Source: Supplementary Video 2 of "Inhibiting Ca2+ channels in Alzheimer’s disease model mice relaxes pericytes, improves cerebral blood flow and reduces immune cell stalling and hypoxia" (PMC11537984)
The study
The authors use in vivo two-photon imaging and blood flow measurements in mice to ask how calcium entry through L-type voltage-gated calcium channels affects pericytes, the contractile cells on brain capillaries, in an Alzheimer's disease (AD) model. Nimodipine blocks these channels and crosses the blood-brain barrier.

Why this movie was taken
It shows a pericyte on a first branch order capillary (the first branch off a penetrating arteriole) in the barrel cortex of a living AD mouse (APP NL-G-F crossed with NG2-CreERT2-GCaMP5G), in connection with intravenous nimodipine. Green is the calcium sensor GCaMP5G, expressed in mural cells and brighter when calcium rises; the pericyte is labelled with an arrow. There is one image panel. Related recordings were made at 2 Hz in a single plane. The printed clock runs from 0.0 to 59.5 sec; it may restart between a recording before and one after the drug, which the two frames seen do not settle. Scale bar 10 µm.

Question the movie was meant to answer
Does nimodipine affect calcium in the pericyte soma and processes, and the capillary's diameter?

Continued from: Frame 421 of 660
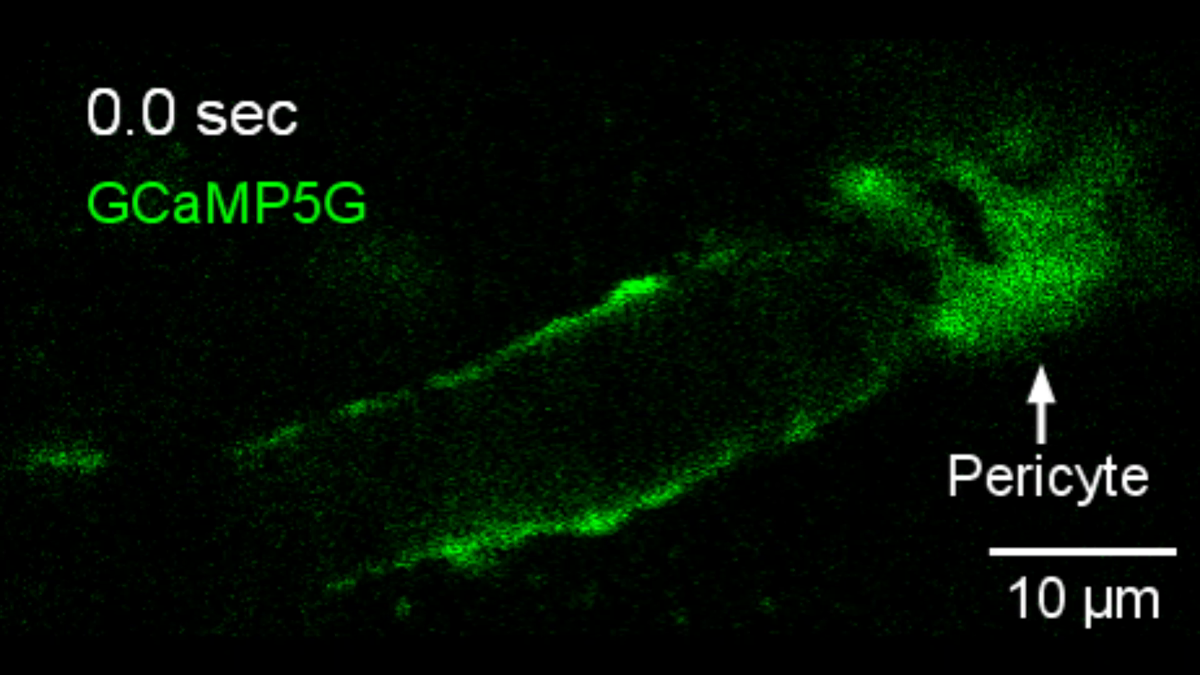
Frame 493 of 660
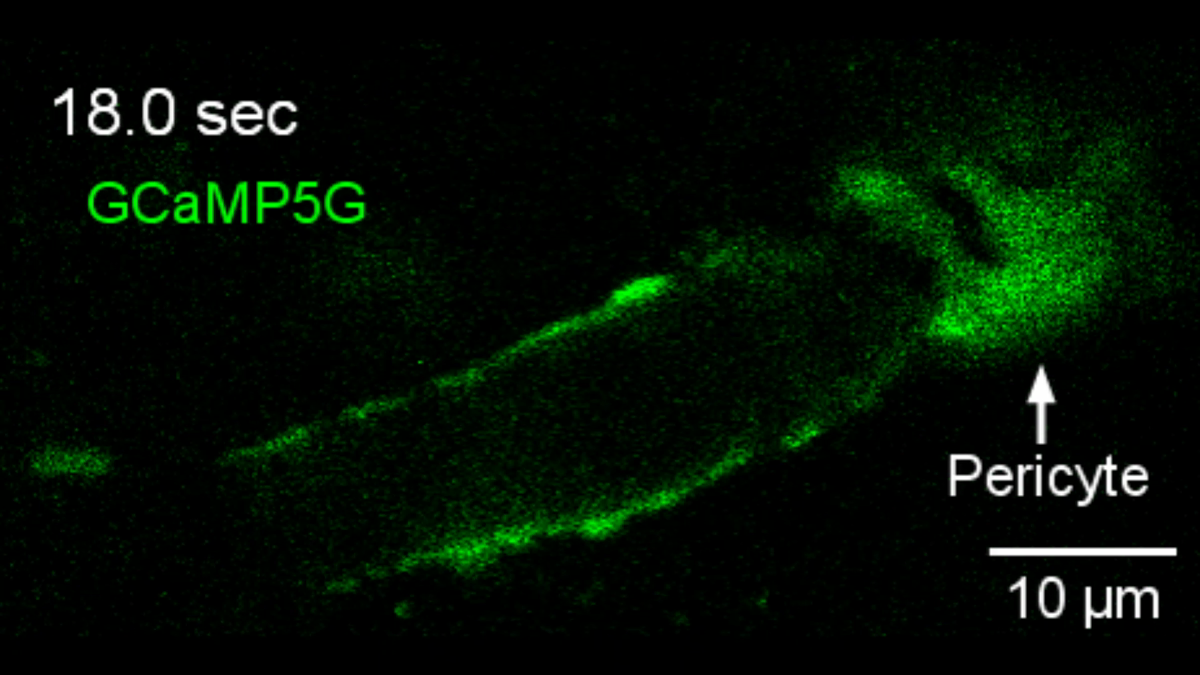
The pericyte holds the capillary open after nimodipine, but its tone still seems to swing gently around the wider diameter. The walls draw in from about 9.9 to 9.5 µm by 7–8 s and ease back to 9.9 µm by 18 s, a change of about 4% shared along the vessel. GCaMP5G in the soma moves the opposite way, highest at about 8 s and some 15–20% lower by 17–18 s, and the soma's junction with the wall process is brightest at about 6 s. In other work, calcium in pericytes near the arteriole rises as the vessel narrows during vasomotion (PMC8294852). A remnant of that rhythm would fit, but the tissue also sways sideways, so a rocking focal plane could produce both changes.

In the processes, calcium signalling is much quieter than before the drug. The process end on the opposite wall, which used to flicker by a third to a half, now varies by only about a tenth, and the patches on the facing wall persist. Such constant brightness may mark local sensor amount or process thickness rather than repeated calcium events. Loss of channel-driven events under continued L-type block is the likely reason for the quiet.

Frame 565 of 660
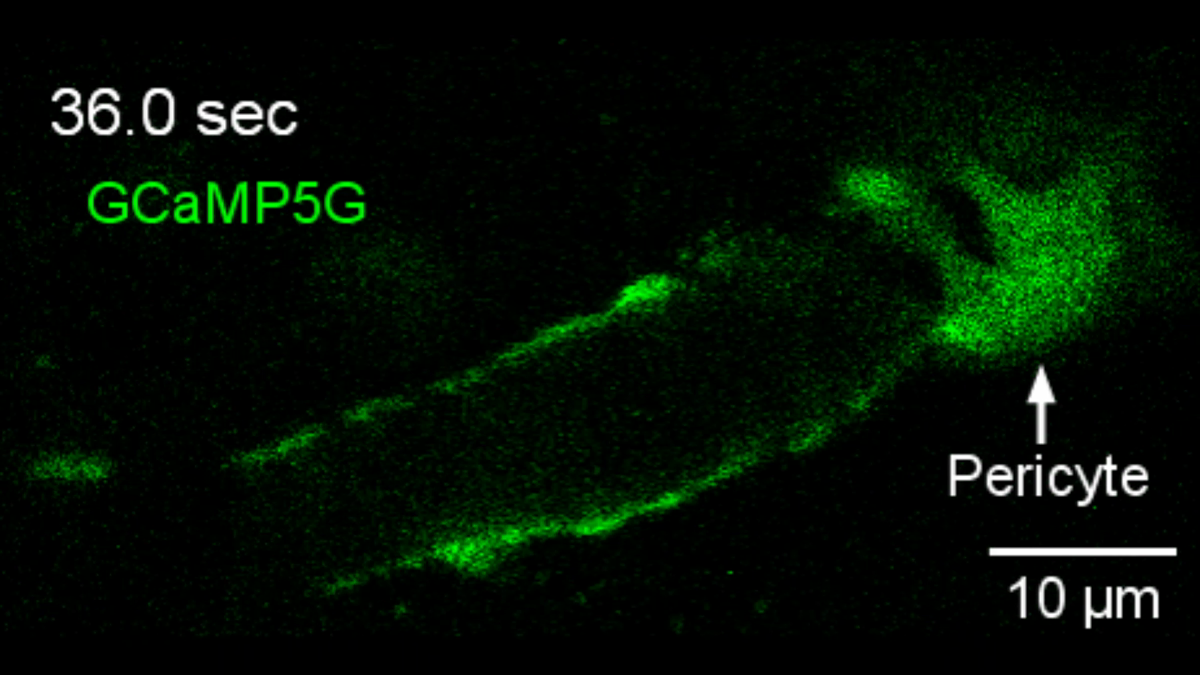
The pericyte remains relaxed under nimodipine, and the capillary swings through another small cycle without returning toward its baseline width. The walls narrow from about 9.9 µm at 19 s to 9.5 µm at 23–24 s, then widen again to 9.9 µm at 34 s, roughly 15 s after the previous peak. The soma's GCaMP5G peaks at about 25 s, close to the narrowest point, and has faded by 28–34 s. Its junction with the wall process follows: bright at 24–26 s, weakest at 33 s and brighter at 36 s. This repeat strengthens the reading of a slow rhythm, with calcium high as the vessel narrows. It could be weak contraction of the pericyte itself, or passive change driven by arterioles upstream. The sideways sway of the tissue has much the same rhythm, so focus remains a rival explanation.

The process end on the opposite wall and the main patch on the facing wall stay bright throughout and vary little, and no process event like those before the drug stands out. Quieter processes with some calcium left in the soma fit block of most, but perhaps not all, of the calcium entry. Store release or other channels could supply the rest.

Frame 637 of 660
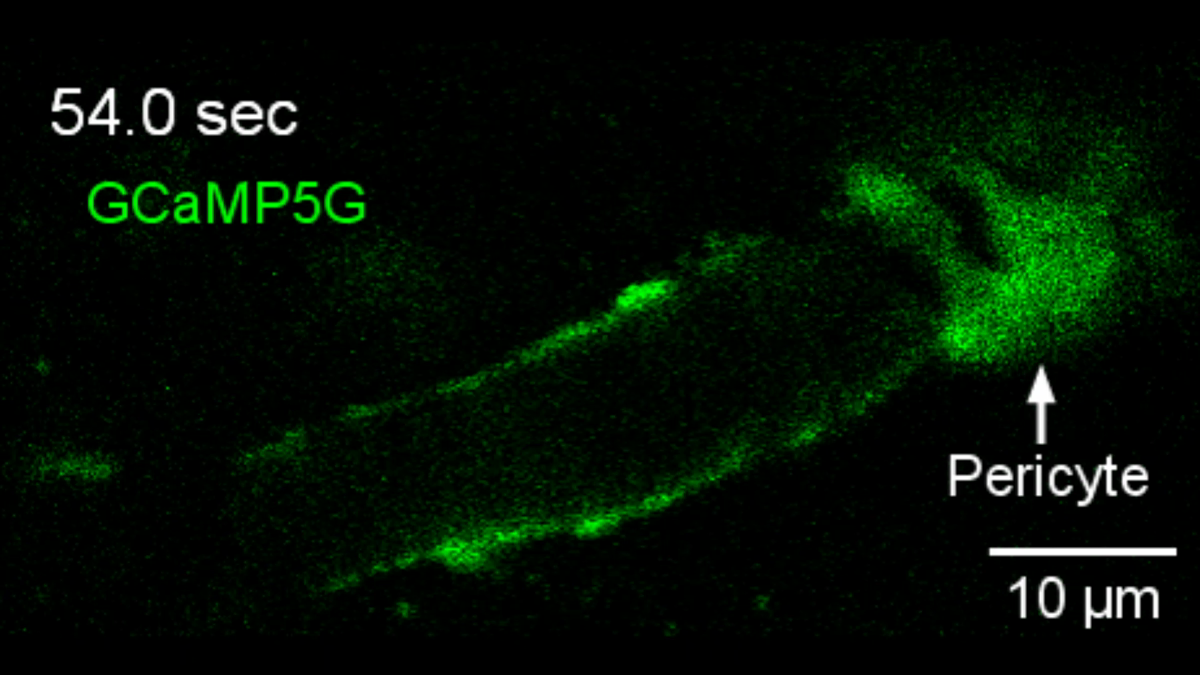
The pericyte stays relaxed to 54 s, with the capillary still completing its slow cycles at the wider diameter: about 9.5 µm at 39 s, 9.9 µm at 50 s and 9.5 µm again at 54 s. The soma's GCaMP5G again runs opposite, highest at about 40 s, lowest around 50 s and recovering by 54 s. The rhythm, near one cycle per 15 s, has now repeated over the whole recording. Before the drug no such width rhythm stood out. Weak pericyte vasomotion, pressure swings from upstream or slight rocking of the focal plane could each explain it.

One local event does break the quiet. At 48 s a stretch of the soma-side wall process about 5 µm long brightens by about half and fades within about half a second, much like events before the drug. The soma does not brighten with it, and the vessel is widening at that moment, so the event causes no visible contraction. A few channels that escaped the block, or store release, could produce it.

The process end on the opposite wall remains bright throughout. Pericyte tone has thus not recovered within about a minute, which fits lasting block of L-type channels, though low upstream arteriolar tone could contribute.

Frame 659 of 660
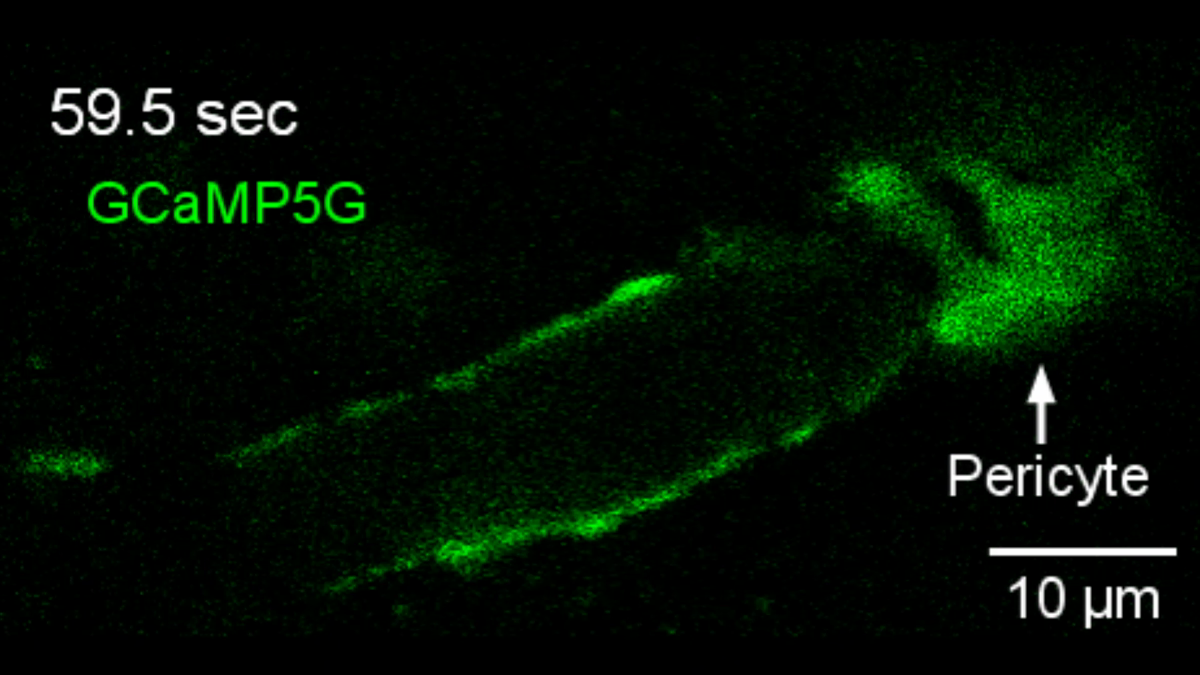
The pericyte ends the post-nimodipine recording still relaxed: its capillary is about 9.5 µm wide on average at 54–55 s, nearer 10 µm toward the soma, and begins to widen again by 59.5 s, against 6–7 µm before the drug. Lasting block of L-type channels probably keeps calcium entry and myosin activity too low to restore tone, though relaxed upstream arterioles may contribute.

The process end on the opposite wall keeps its brightness to within about 15%, whereas before the drug it rose by half and faded within about a second at this stage. That supports quieter calcium signalling. The soma and its far side dim in GCaMP5G from 55 to 59.5 s as the vessel starts to widen, which is where the slow rhythm should take them. A falling phase of somatic calcium fits, but the cell also shifts sideways over the same seconds, so focus drift could account for some or all of it.

The movie therefore shows a wider vessel, a dimmer soma and wall processes, and far fewer process events after nimodipine. The sensor changes point to lower calcium, although a calcium-insensitive reference would be needed to separate that fully from focus.

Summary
The pericyte sits on a first branch order capillary, its processes tracing both walls. From other work, calcium entering through L-type channels, amplified by stores and chloride channels, activates myosin and tightens the vessel.

Before the drug (0–59.5 s, frames 91–329, after a title card saying so), GCaMP5G flickered in separate stretches of process, typically by a third to a half for a second or so, and once in both walls together (5–9 s). The soma varied by about a tenth. The walls stayed 6.4–6.8 µm apart on average, so most signals rode on steady tone.

A second title card covered the drug interval. Afterwards (0–59.5 s, frames 421–659), probably the same cell held its walls about 9.7 µm apart on average. The soma was about 40% dimmer and process events were rare, one clear exception being at 48 s. The width swung gently by about 4% every 15 s, with somatic GCaMP5G highest when the vessel was narrowest. Blocked calcium entry probably relaxed the cell, though relaxed arterioles upstream could contribute.

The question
Largely, for this one cell. The capillary widens by nearly half, from 6–7 µm at frames 91 and 307 to about 9–10 µm at frames 493 and 659, without returning toward baseline over a minute. The dilation happened off camera. The walls are equally thin and sharp in both recordings, so a changed focal plane probably explains little of it.

GCaMP5G falls by about 40% in the soma and two thirds in the wall process beside it. The process end on the opposite wall and a structure beyond the vessel keep their brightness, which argues against a general loss of light. Local rises of at least a quarter along the walls number about 34 before and 3 after, counted with the same threshold. Both changes fit lower calcium, and in healthy mice nimodipine also lowered basal sensor signal and events in such pericytes and dilated these vessels (PMC12491807). However, the soma's outline has changed, so focus could account for part of the dimming. One cell with no vehicle control cannot establish cause.

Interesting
1. Process calcium flickers at baseline mostly without the soma or the lumen following (29.5–31 s and 54 s, for example), yet when both walls brightened together (5–9 s) the vessel narrowed by about 0.2 µm. Local signals may be too brief and confined to alter tone unless many coincide. Low to moderate confidence, since it happened once and is near the measuring limit. Longer recordings with labelled plasma would test it.

2. The process end on the opposite wall changes from flickering before the drug to steady afterwards at about the same average brightness, while most of the cell dims. It may be a sensor-rich or thick spot whose channel-driven events have stopped, or a site of persistent calcium. Low confidence. Imaging with a calcium-insensitive reference, such as excitation near 800 nm in this mouse line, could separate these.

3. A 15 s rhythm in width appears after nimodipine (9.5–9.9 µm, four cycles), opposite in phase to somatic GCaMP5G, where none stood out before. In other work such pericytes show this inverse relation during vasomotion (PMC8294852), yet nimodipine reduced vasomotion in healthy mice (PMC12491807). It may be residual pericyte vasomotion using other calcium sources, or pressure swings from upstream. Moderately sure of the rhythm, unsure of its origin, as the tissue sways in time with it and the focal plane may rock. Image stacks with labelled plasma, recorded together with the feeding arteriole, would test this.

